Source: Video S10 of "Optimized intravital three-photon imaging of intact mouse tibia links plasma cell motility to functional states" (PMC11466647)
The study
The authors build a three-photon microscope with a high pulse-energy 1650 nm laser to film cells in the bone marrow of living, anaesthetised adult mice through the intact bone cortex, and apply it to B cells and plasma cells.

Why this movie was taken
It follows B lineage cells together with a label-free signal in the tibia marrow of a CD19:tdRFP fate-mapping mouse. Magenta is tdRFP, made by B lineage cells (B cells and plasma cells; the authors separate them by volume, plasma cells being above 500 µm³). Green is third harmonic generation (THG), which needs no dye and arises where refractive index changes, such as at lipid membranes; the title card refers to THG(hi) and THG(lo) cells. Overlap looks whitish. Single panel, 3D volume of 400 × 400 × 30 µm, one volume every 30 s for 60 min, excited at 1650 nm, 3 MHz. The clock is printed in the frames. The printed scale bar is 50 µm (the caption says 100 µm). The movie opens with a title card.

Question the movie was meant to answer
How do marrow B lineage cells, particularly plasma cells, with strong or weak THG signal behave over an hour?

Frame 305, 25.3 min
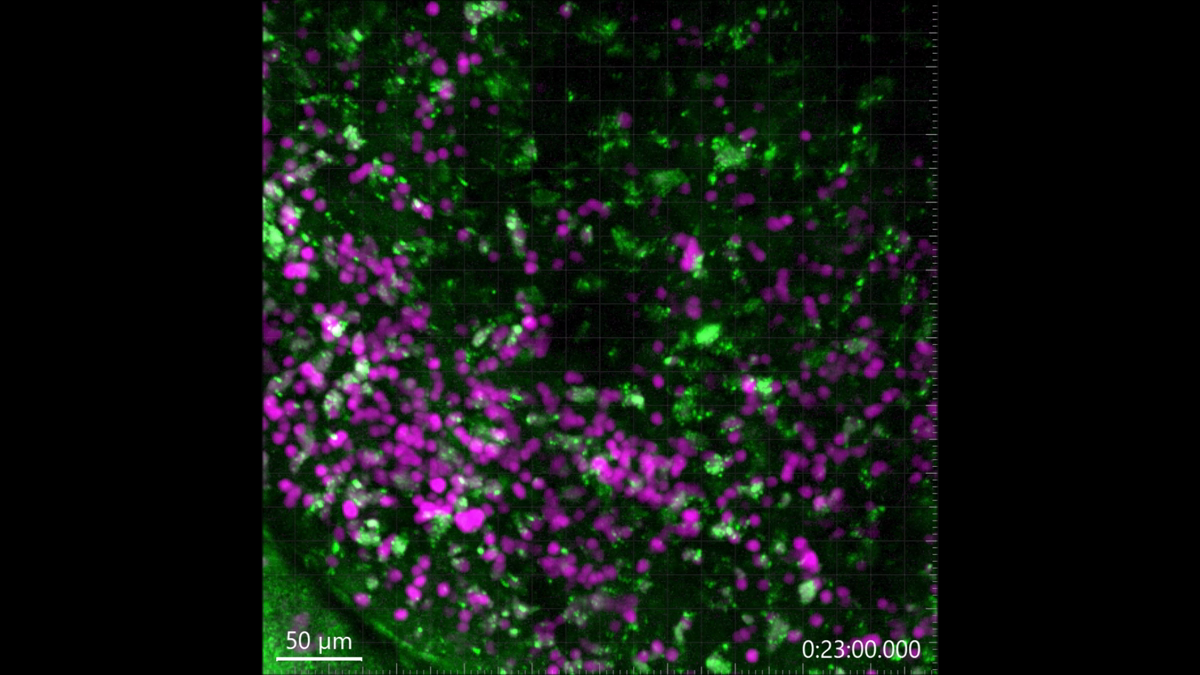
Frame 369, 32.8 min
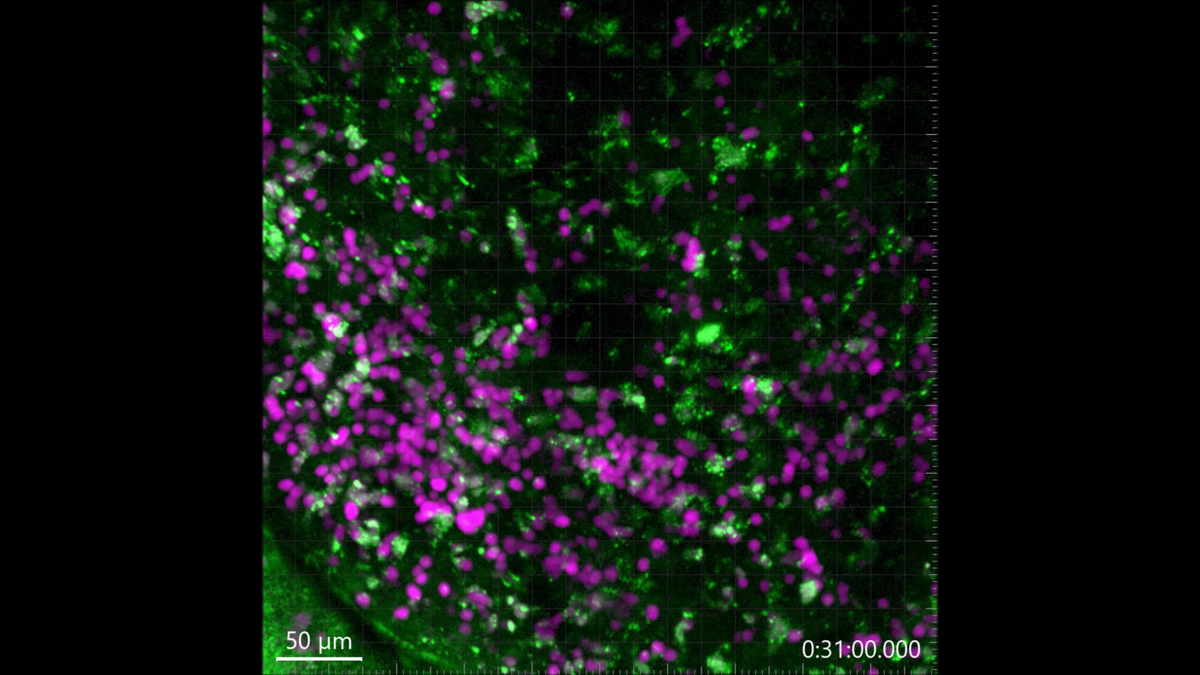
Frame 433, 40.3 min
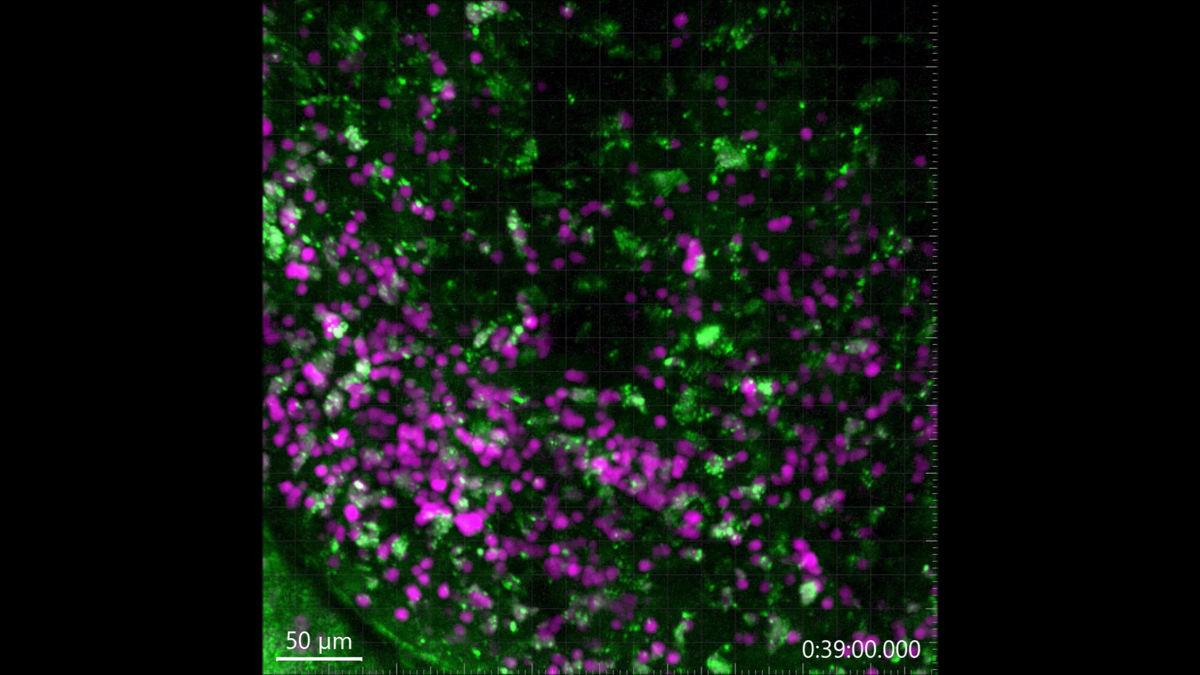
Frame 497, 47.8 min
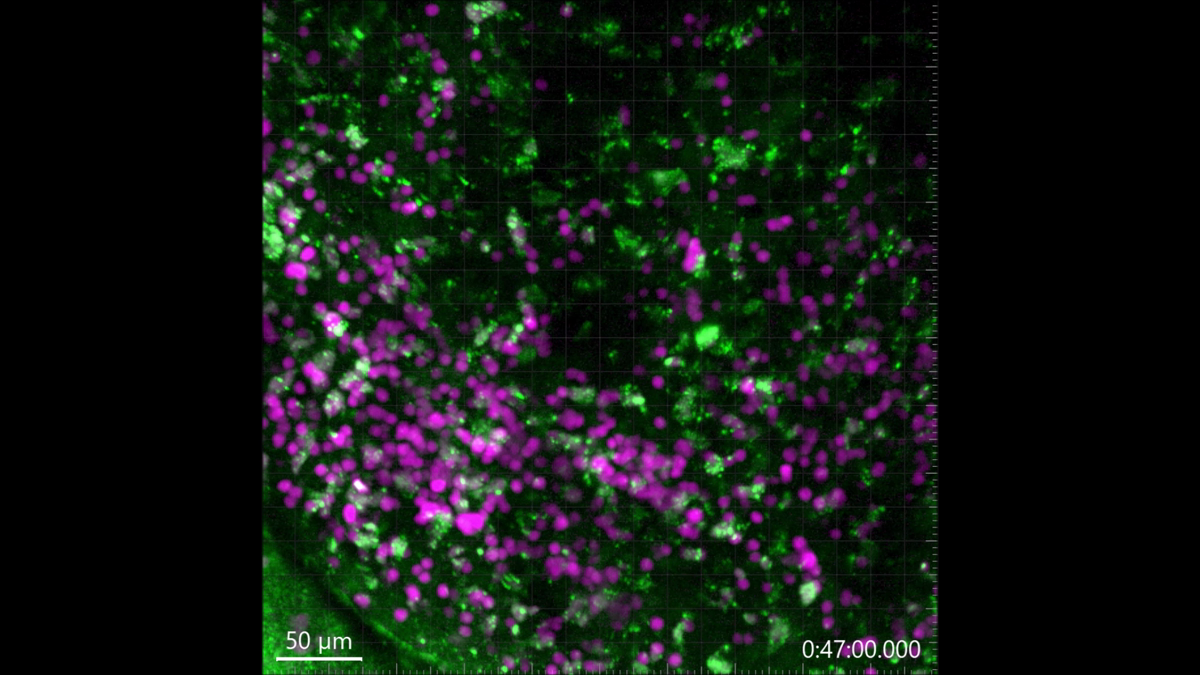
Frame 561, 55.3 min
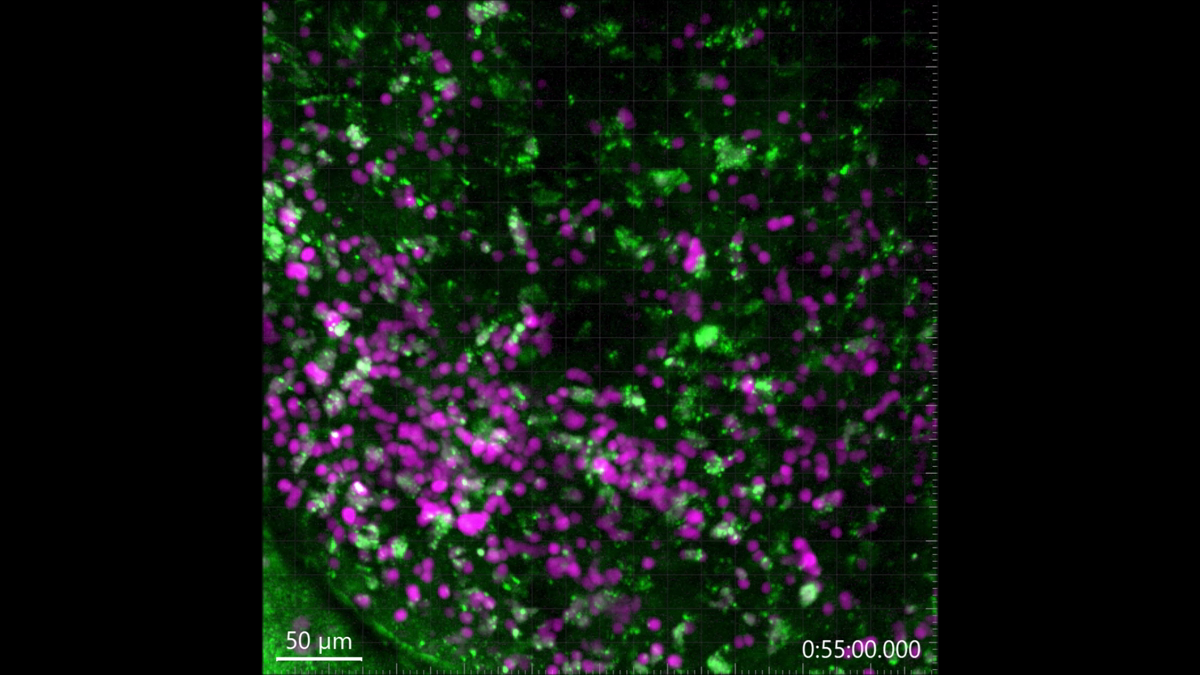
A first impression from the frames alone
A fixed THG spot becomes covered by a growing tdRFP body, so an apparent THG(hi) cell forms without a THG rise. Seen: the spot is THG-bright and stationary from the start. tdRFP over it rises gradually from about 20 to 47 min on the printed clock, then spreads into a cell-sized body centred on the same site until the end, with THG almost constant. A crawling cell would usually cover a spot within a few volumes, as other small cells here do, so a rise over tens of minutes is unusual. Inference: slow overlay in depth, enclosure of a refractile object by a B lineage cell, a phagocyte accumulating tdRFP material, or a refractile inclusion inside a cell that is rising into the volume. Immunoglobulin inclusions of the Russell body type would be a novel reading, but nothing here proves it.

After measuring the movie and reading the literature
A fixed bright granule slowly gains red signal
In the marrow of one living mouse, 1 of 152 stationary refractile spots gradually gained strong signal in the B-cell fluorescence channel over about 25 minutes, and the public movies cannot decide between a cell settling over it, emission from the granule itself and uptake of fluorescent material.

What cannot be tested comes first. THG at this spot is clipped for the whole hour, so "without a THG rise" stays open, and no single optical sections are public, so a gap between a cell and the spot cannot be sought. Cause is therefore untested.

What is seen is one event: 1 of 152 persistent THG spots, in one recording of one mouse. A rod-shaped, almost stationary spot gains red signal from about 15 min and reaches the display ceiling soon after 40 min. No other THG spot changes as much. The second half of Video S6 is the same recording shown as tdRFP only, from an oblique angle, and it holds the same event, so the green layer did not create it. It is a second view, not a repeat.

The claim that a slow rise is unusual fails. The same scan found 14 other rising sites, all poor in THG, several of them slow, and slow fades as well. One such cell coming to rest on one of 152 THG spots would need no new biology. That makes an ordinary tdRFP cell settling on the granule the best supported reading, at about 40%.

Two measurements count against it. From 22 to 34 min the red outline copies the granule, about 4.4 by 7 µm, narrower than most tdRFP cells (median 5.9 by 6.9 µm); it becomes cell-sized, 7 by 10.5 µm, only when clipping exaggerates size. And stereo depth from the two views places it inside the volume, with no travel from a face after 25 min. But other slow risers are mid-volume too, and depth was unreliable while the signal was dim.

Emission growing from the granule itself (32%) explains the early outline, and fluorescence growing in fixed spots under repeated scanning is documented (PMC4208781). Against it, 151 other spots under the same beam do not follow, and the authors' histology shows no damage. A phagocyte collecting tdRFP material (15%; compare PMC7614509) and an inclusion inside a B lineage cell (8%) lack any marker.

The paper compares motility of THGhi and THGlo plasma cells and does not mention the event in Figs 5 and 7, the text read or the mmc1 passages; mmc2 and Fig 6 were not opened. What remains is a caution from one case: a tdRFP-positive, THG-bright object can appear within an hour in a projection, so scoring at one time may mislead.

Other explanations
1. Red emission growing from the granule itself (photoproduct or autofluorescence under repeated scanning), about 32%. Needed test, the emission spectrum and dose dependence at the site, cannot be run. FOR: granule-shaped early red, fixed place, confirmed in the tdRFP-only rendering; the region had been filmed for an hour at 1100 nm beforehand, though in a volume drawn at another depth; growing fluorescence in fixed spots is documented. AGAINST: 151 of 152 THG spots under the same beam do not do it to this degree; final outline exceeds the granule; the paper finds no rise in HSP70, TUNEL, CD68 or Ly6G after 2 h.
2. A sessile phagocyte gathering tdRFP material, about 15%. Needed test, a macrophage marker, is absent. FOR: slow, in place, wider later; a bright tdRFP body about 12 µm away shrinks (230 to 127 px). AGAINST: it shrinks mainly before 25 and after 50 min, out of step with the rise; no transfer seen.
3. A B lineage cell with a refractile inclusion (including Russell-body-like) entering view or raising tdRFP, about 8%. Needed test, immunoglobulin staining, is absent. FOR: sessile, THG-bright, finally cell-sized. AGAINST: stereo depth disfavours entry through a volume face; an inclusion should exclude early tdRFP; near-maximal new reporter in 30 min is implausible (established knowledge).
4. THG leakage into red, or drift/display change, about 5%: THG outline flat while red climbs and neighbours do not rise; but green is clipped, so leakage is not strictly excluded.

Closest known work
Nearest opened: PMC4208781 (passages): endogenous fluorescence rises gradually in spots that grow in size and number under repeated multiphoton scanning. Same: slow growth of emission at fixed spots. Differs: brain, picosecond two-photon, many spots, no reporter, no THG. Left as new: one THG granule in tibia marrow gaining signal in the tdRFP channel, cause untested.
PMC7614509 (passages): non-migratory macrophages capture B-cell fragments in germinal centres. Same: sessile collector of B-cell material. Differs: lymph node, marked macrophages, discrete capture, no THG granule.
PMC11466647 (source): THGhi marks ER-rich, slow plasma cells; does not describe an apparent THGhi cell forming by overlap.
Abstract openings only: PMC5109028 (THG of leukocyte types), PMC2726631 (macrophage uptake of labels), PMC6087615 and PMC10856670 (Russell bodies/Mott cells in tissue).

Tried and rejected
Axial drift: neighbouring tdRFP did not rise. Entry from a volume face: mid-range stereo depth from 25 min, precision a few micrometres, uncertain before 24 min. Granule emission as leading reading: demoted, because 151 of 152 spots do not do it and up to 14 THG-poor sites also rise. Censored Gaussian fits to separate brightening from growth: sigmas stable to about 45 min, then degenerate, not used. Transfer from the shrinking neighbour: timing does not match. The 1100 nm leg as a before-image: alignment only 0.62 and different depth, site not identifiable. First drift script failed for memory.

